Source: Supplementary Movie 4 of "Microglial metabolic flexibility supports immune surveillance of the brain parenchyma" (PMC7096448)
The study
The authors image microglia, the brain's resident immune cells, in living mice and in acute mouse brain slices, and ask which nutrients fuel their movement and their response to damage.

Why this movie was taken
It is the glucose-free (label "Aglycemia") member of a pair; Movie 3 is the same test with glucose. Acute hippocampal slice (CA1 stratum radiatum, about 150 µm deep, 32 °C) from an adult CX3CR1-EGFP/+ mouse, in which microglia express EGFP (shown white on black). Glucose in the bath was replaced by sucrose for 75 min before filming. Two-photon projections of stacks about 30 µm deep, single panel, 1 min per frame for 30 min, after an opening title card. A focal laser lesion is made at minute 15 (90 min after glucose removal); the lesion itself autofluoresces. A red circle is drawn near the centre in the last frame; it probably marks the lesion, but the text does not say so. Field 144 × 144 µm; no printed clock.

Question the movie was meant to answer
How do microglia behave before and after a focal laser lesion when the slice has no glucose?

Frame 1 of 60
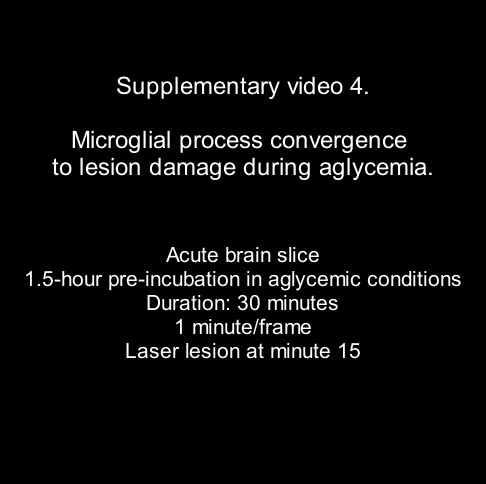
Microglia in this hippocampal slice each hold a territory of neuropil, with a small soma that stays largely in place and branched processes that continually extend and retract to survey synapses and neighbouring cells. EGFP expressed from the Cx3cr1 locus fills their cytoplasm, so process movement can be followed directly, while neurons and astrocytes stay dark. In other work, injured cells release ATP, which is partly broken down to ADP; microglial P2Y12 receptors sense these nucleotides and steer actin-driven process growth toward the source, so that the tips wall off the damage within tens of minutes.

Actin turnover, membrane traffic and ion pumping all consume ATP. The experiment removes glucose, the usual glycolytic fuel, and asks whether surveillance and then the lesion response can continue. If they do, the cells must be drawing on something else, possibly glutamine, fatty acids or residual stores, feeding mitochondria that still have oxygen.

No cell is visible yet: this opening card gives only the conditions, and its 1.5 h of aglycemia matches 75 min before filming plus the 15 min baseline before the lesion. Its word "convergence" names the behaviour being tested; the state of the microglia remains to be seen.

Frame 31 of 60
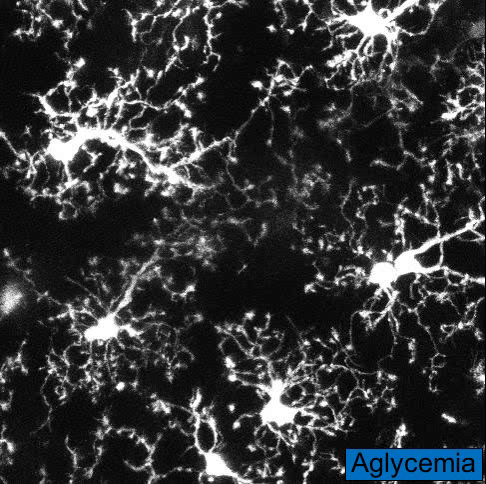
After roughly 75 min without glucose, the microglia still hold an elaborately branched shape. At least six somata are in view, most sending out thick primary processes that divide into fine, looping branches with many bulbous tips, and the arbors mostly occupy separate territories. The cells keep their EGFP, so their membranes are probably largely intact, and the arbors show no wholesale retraction or fragmentation. In other work, depolarised microglia in hippocampal slices retract their processes and survey less [PMC5783715], and both membrane potential and the cytoskeleton need ATP, so energy supply has probably not collapsed. The fuel remains unidentified, and shape alone cannot show whether the processes are still moving.

This is the start of the 15 min baseline: no lesion autofluorescence stands out near the centre, and no processes point to a common target. The area between the central arbors looks sparse but holds dim, fine branches and a slender vertical process, so it probably belongs to a microglial cell lying mostly outside the imaged depth, not to empty tissue. The two touching somata could be recent daughters or cells overlapping in the projection.

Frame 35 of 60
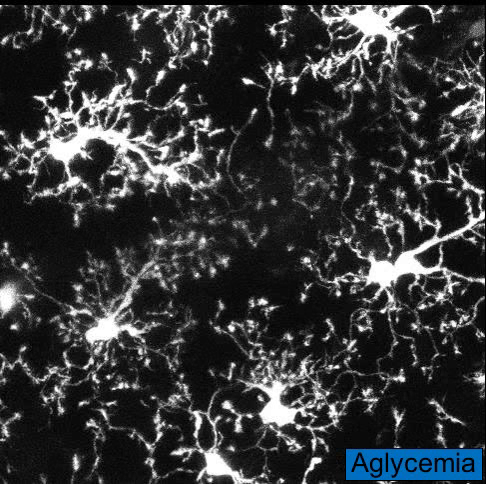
The microglia are still surveying: without glucose, they remodel their fine branches from minute to minute while somata and thick primary processes stay put. This answers the question left open by shape alone. The cells between the curved cell and its top-right neighbour show it best. A long, thin strand rises from the dim central arbor, passes the edge of the curved cell and joins a tuft of branches above it. Branches from the top-right cell link to that tuft within a minute; then, about two minutes later, the strand parts from the tuft, leaving a gap of several micrometres. Elsewhere, tips shift and reshape in many directions. A slight change in focal depth could hide or reveal some thin branches, but it would not easily explain opposite changes in neighbouring ones.

Such movement probably needs continuing actin turnover and membrane supply, so ATP is still being made or drawn from reserves. The pace is probably not abnormal: in a companion movie from this study, where glucose is removed during filming, the share of arbor replaced each minute stays at about the same level before and for an hour after the switch. No common target is evident, as expected before the lesion.

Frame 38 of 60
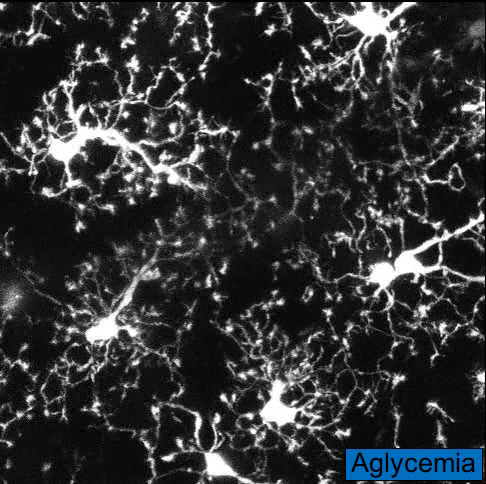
The microglia keep surveying without glucose, and extension and retraction now run side by side within single neighbourhoods. The thin strand left by the broken bridge shortens by about 7 µm over three minutes, while the nearest branch of the curved cell lengthens toward it until the two meet or overlap. On the far side of this cell's arbor, fine branches lengthen and link into arcades, while its soma and thick curved process stay put.

A few micrometres per minute is within the usual range for surveying microglia in other work, so actin assembly and disassembly are probably both still powered, arguing against a stall. More fine branches also appear in the sparse centre, but a soma at the left edge dims, so a small depth shift may be revealing some of them. No shared direction suggests a damage signal yet; this is still baseline.

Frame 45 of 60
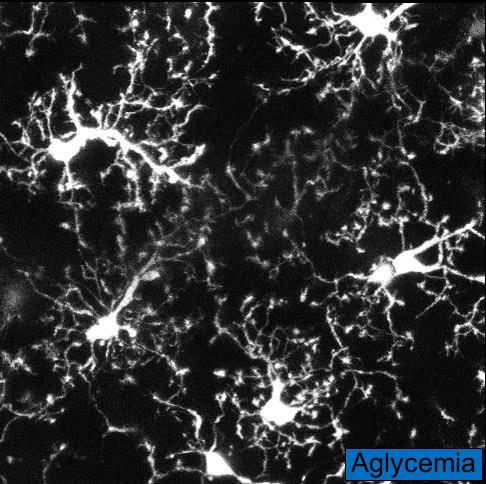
The microglia are still redistributing their processes at the end of the 15 min baseline, now redrawing territory edges as well as fine twigs. The curved cell gives up the arcades over its upper left side, while two thin branches push from its underside into the nearly empty strip facing its lower neighbour. One is an existing twig, tipped by a bulb for most of this interval, which rearranges and grows about 5 µm further; the other is new and extends more than 10 µm past the old margin. Both changes fall mostly in the last two or three minutes. Above the paired somata, a looped branch fades and then is gone, and a fine bridge again joins the central strand to the top-right cell's side, so that contact was not permanently lost.

Gain on one side and loss on another argues against energy failure, which would probably stall or shrink whole arbors; ATP from a non-glucose source or reserves is presumably still sufficient. The soma at the left edge dims sharply and one paired soma slightly in the same minutes, so a depth shift may exaggerate the latest losses, the loop included. The new branches do not share a central target and no lesion signal is visible: this is still surveillance.

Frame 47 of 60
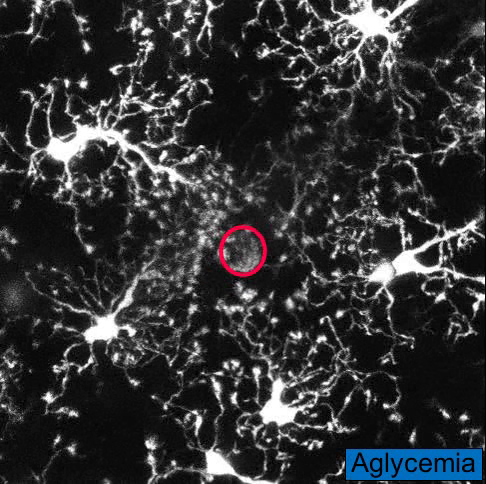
The microglia have now been given a damage signal and, without glucose, are already turning from random survey to directed growth. The lesion appears as a dim autofluorescent disc about 14 µm across inside the circle, brightest along its lower rim, and within about a minute the nearest arms of three cells change. The curved cell and its lower neighbour show dense, fine, blunt tips on the side facing the lesion, which already touch the circle's upper left edge. The lower central cell's branch tips swell, and the foremost ones advance about 3 µm toward the lesion in one minute. The right-hand paired cells respond less so far.

In other work, damaged cells release ATP, and microglial P2Y12 receptors turn it into directed process growth [PMC5783715], so sensing and actin-driven growth are probably both still working. The whole imaged volume seems to shift in depth as the lesion is made, so part of the sudden crowding of tips may be a new focal level; the advance in the following minute does not depend on it. The same shift probably explains why the central strand is now only faintly traceable. A long branch on the lower neighbour's far side is gone, but it was already thinning before the lesion, so it need not be a response.

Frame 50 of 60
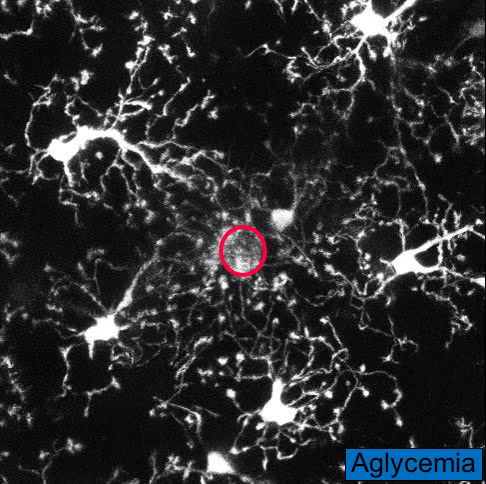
Without glucose, the microglia now carry out directed convergence: their nearest arms have become streams of processes pointed at the lesion. The lower central cell shows it best. Its swollen tips reach the lesion's lower margin, and one cluster advances at roughly 2 µm per minute, trailing thin, straighter stalks where there was a looping arbor. That is within the range measured for growth toward ATP in hippocampal slices supplied with glucose, about 1.5 to 2.7 µm per minute at moderate ATP doses [PMC6498419]. To the left, the dense tips of the curved cell and its neighbour draw in around the lesion's edge. The right-hand cell, slower at first, now also has fine branches approaching. Meanwhile somata stay put, so the cells redeploy processes instead of migrating.

Neighbours converging together fits a diffusing signal, probably ATP/ADP, with enough cellular ATP left to power sustained actin growth.

A bright body about 6 µm wide emerges beside the lesion's upper right edge, about 15 µm from its centre. It sits where branches already met during the baseline, and one paired soma fades as it brightens, so it is most likely the soma of a resident cell at another depth, coming into view as the tissue drifts. Its arbor is the dim central one, and its trunk is still there after the lesion.

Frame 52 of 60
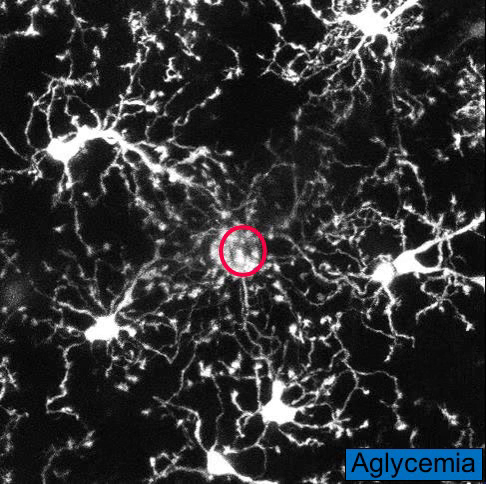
The microglia are consolidating their contact with the lesion: advancing tips are now followed by straight stalks linking soma to wound. Below the lesion, the lower central cell's single thin stalk first becomes traceable back to its primary process, then appears as two parallel strands running about 14 µm straight to the margin. EGFP-rich tips build up within the lesion, first in its lower and left parts: the signal inside is now more than twice that just after the laser. Autofluorescence alone would not explain this, since in the companion glucose movie, where tips have not yet arrived, the lesion slowly dims. From the right, a continuous branch of the paired cell now reaches close to the lesion's edge. ATP supply without glucose still covers sustained growth, while the far-side branches are largely kept.

The body beside the lesion vanishes just as the faded paired soma returns, all in one minute, so the imaged depth has been reset and the body was most likely a soma, not a swollen process. That reset also means that the stalks' sudden brightness and apparent doubling, and the right-hand branch's sudden continuity, may owe something to focus; the build-up of signal in the lesion runs on smoothly through it.

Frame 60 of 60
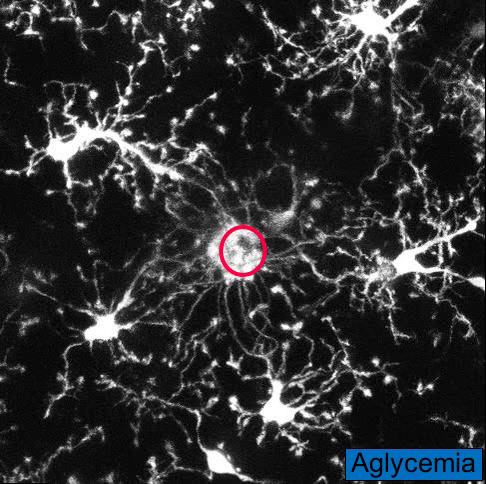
By about 14 min after the lesion, and roughly 105 min after glucose removal, the microglia are enclosing the wound. EGFP-rich tips build up over it and most strongly at its left and lower edges, where they extend beyond the circle, leaving smooth, thin stalks fanning back to several cells; the upper right edge is less covered. Below, the lower central cell's two strands become at least four, while the scattered tips between it and the wound thin out. The paired cell on the right now sends several strands too. Somata stay put and most far-side branches remain and keep remodelling, so the response remains local.

Many arms arriving at one site fits continued nucleotide-guided growth, with cytoplasm probably concentrating in the tips while the stalks stay thin. The signal inside the lesion rises more slowly than before and then nearly levels, so most of the arrival is probably over. The paired soma again fades as the body beside the lesion returns, supporting a depth shift.

Surveillance and convergence therefore both continue without bath glucose, probably on alternative fuels or reserves. They are not obviously slowed: in the companion glucose movie, most tips are still some 14 µm from the lesion's centre at this time, though those cells began further away and each movie is a single slice.

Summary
Microglia survey their surroundings with actin-driven processes. In other work, ATP/ADP from injured cells acts on P2Y12 receptors and steers those processes to damage [PMC5783715]. In this slice, after about 75 min without glucose, the cells still had branched arbors in mostly separate territories (minute 0). Through the 15 min baseline they extended and retracted fine branches in all directions while their somata stayed put, and some territory edges were redrawn. Within about a minute of the lesion (minute 15), the nearest arms became dense or swollen at their tips, and the foremost moved about 3 µm in a minute. Over 2 to 4 min the tips of neighbouring cells streamed to the wound's edge, one cluster at roughly 2 µm per minute. By about 14 min, the tips had gathered around and over the lesion, joined to their cells by smooth, thin stalks, and the signal inside it had nearly tripled. Movement on this scale probably needs continuing ATP supply, presumably from mitochondria burning other fuels or from remaining stores. The imaged depth drifts, and seems to be reset as the lesion is made and again 6 and 10 min later; this makes individual branch changes uncertain, but not the coordinated convergence. A resident cell lying deeper or shallower beside the lesion fades in and out with it.

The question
Without bath glucose, microglia keep surveying before the lesion and send processes to it afterward. The movie answers this clearly as description. Frames 35, 38 and 45 show undirected remodelling; frames 47, 50, 52 and 60 show early tip changes, directed growth and enclosure of the lesion, which lies inside the circle. Autofluorescence gives the lesion its first, dim signal, but the later rise is mostly arriving EGFP: the lesion dims in the glucose movie, where tips are still on their way, and barely brightens when EGCG is added without glucose and no tips come.

How well the cells cope is only partly answered. In a companion movie, branch turnover is about the same before and after glucose is removed. In the glucose lesion movie the tips advance at roughly 1 µm per minute and most are still about 14 µm from the lesion's centre after 14 min, so the response here is not visibly slower; but those cells began further away, and each movie is one slice. The movie does not identify the fuel or exclude residual glucose or glycogen from neighbouring cells. The EGCG movie, with sluggish arbors and no convergence, fits glutamine as a fuel, though EGCG may have other effects.

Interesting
First, the top-right cell sends no clear fan to the wound, although cells somewhat nearer do (frame 60). Its soma is the farthest of these, about 69 µm from the lesion's centre against 49 to 58 µm. The attractant may fade with distance, or its arms may lie at another depth. Confidence is moderate. Imaging an ATP sensor together with deeper stacks, and varying lesion size, would test this.

Second, wound-facing branches lose side twigs and become smooth stalks, while far-side branches mostly persist (frames 46 to 60). In the glucose movie, by contrast, most responding cells lose nearly all their far-side branches. The shorter distance here may demand less membrane and actin, or supply without glucose may limit how much of the arbor is redeployed. I am fairly sure of the pattern, less of the mechanism. Labelling actin and membrane separately, and reconstructing single arbors in 3D at matched distances, would test it.

Third, dark spots a few micrometres wide remain among the bright signal in the lesion's upper part (frames 52 to 60). They stay in the part that was dimmest when the lesion appeared, so they are probably unfilled gaps, but debris being enclosed is possible. Confidence is low. A second-colour label for damaged cells and for phagosomes, followed for longer, would distinguish these.

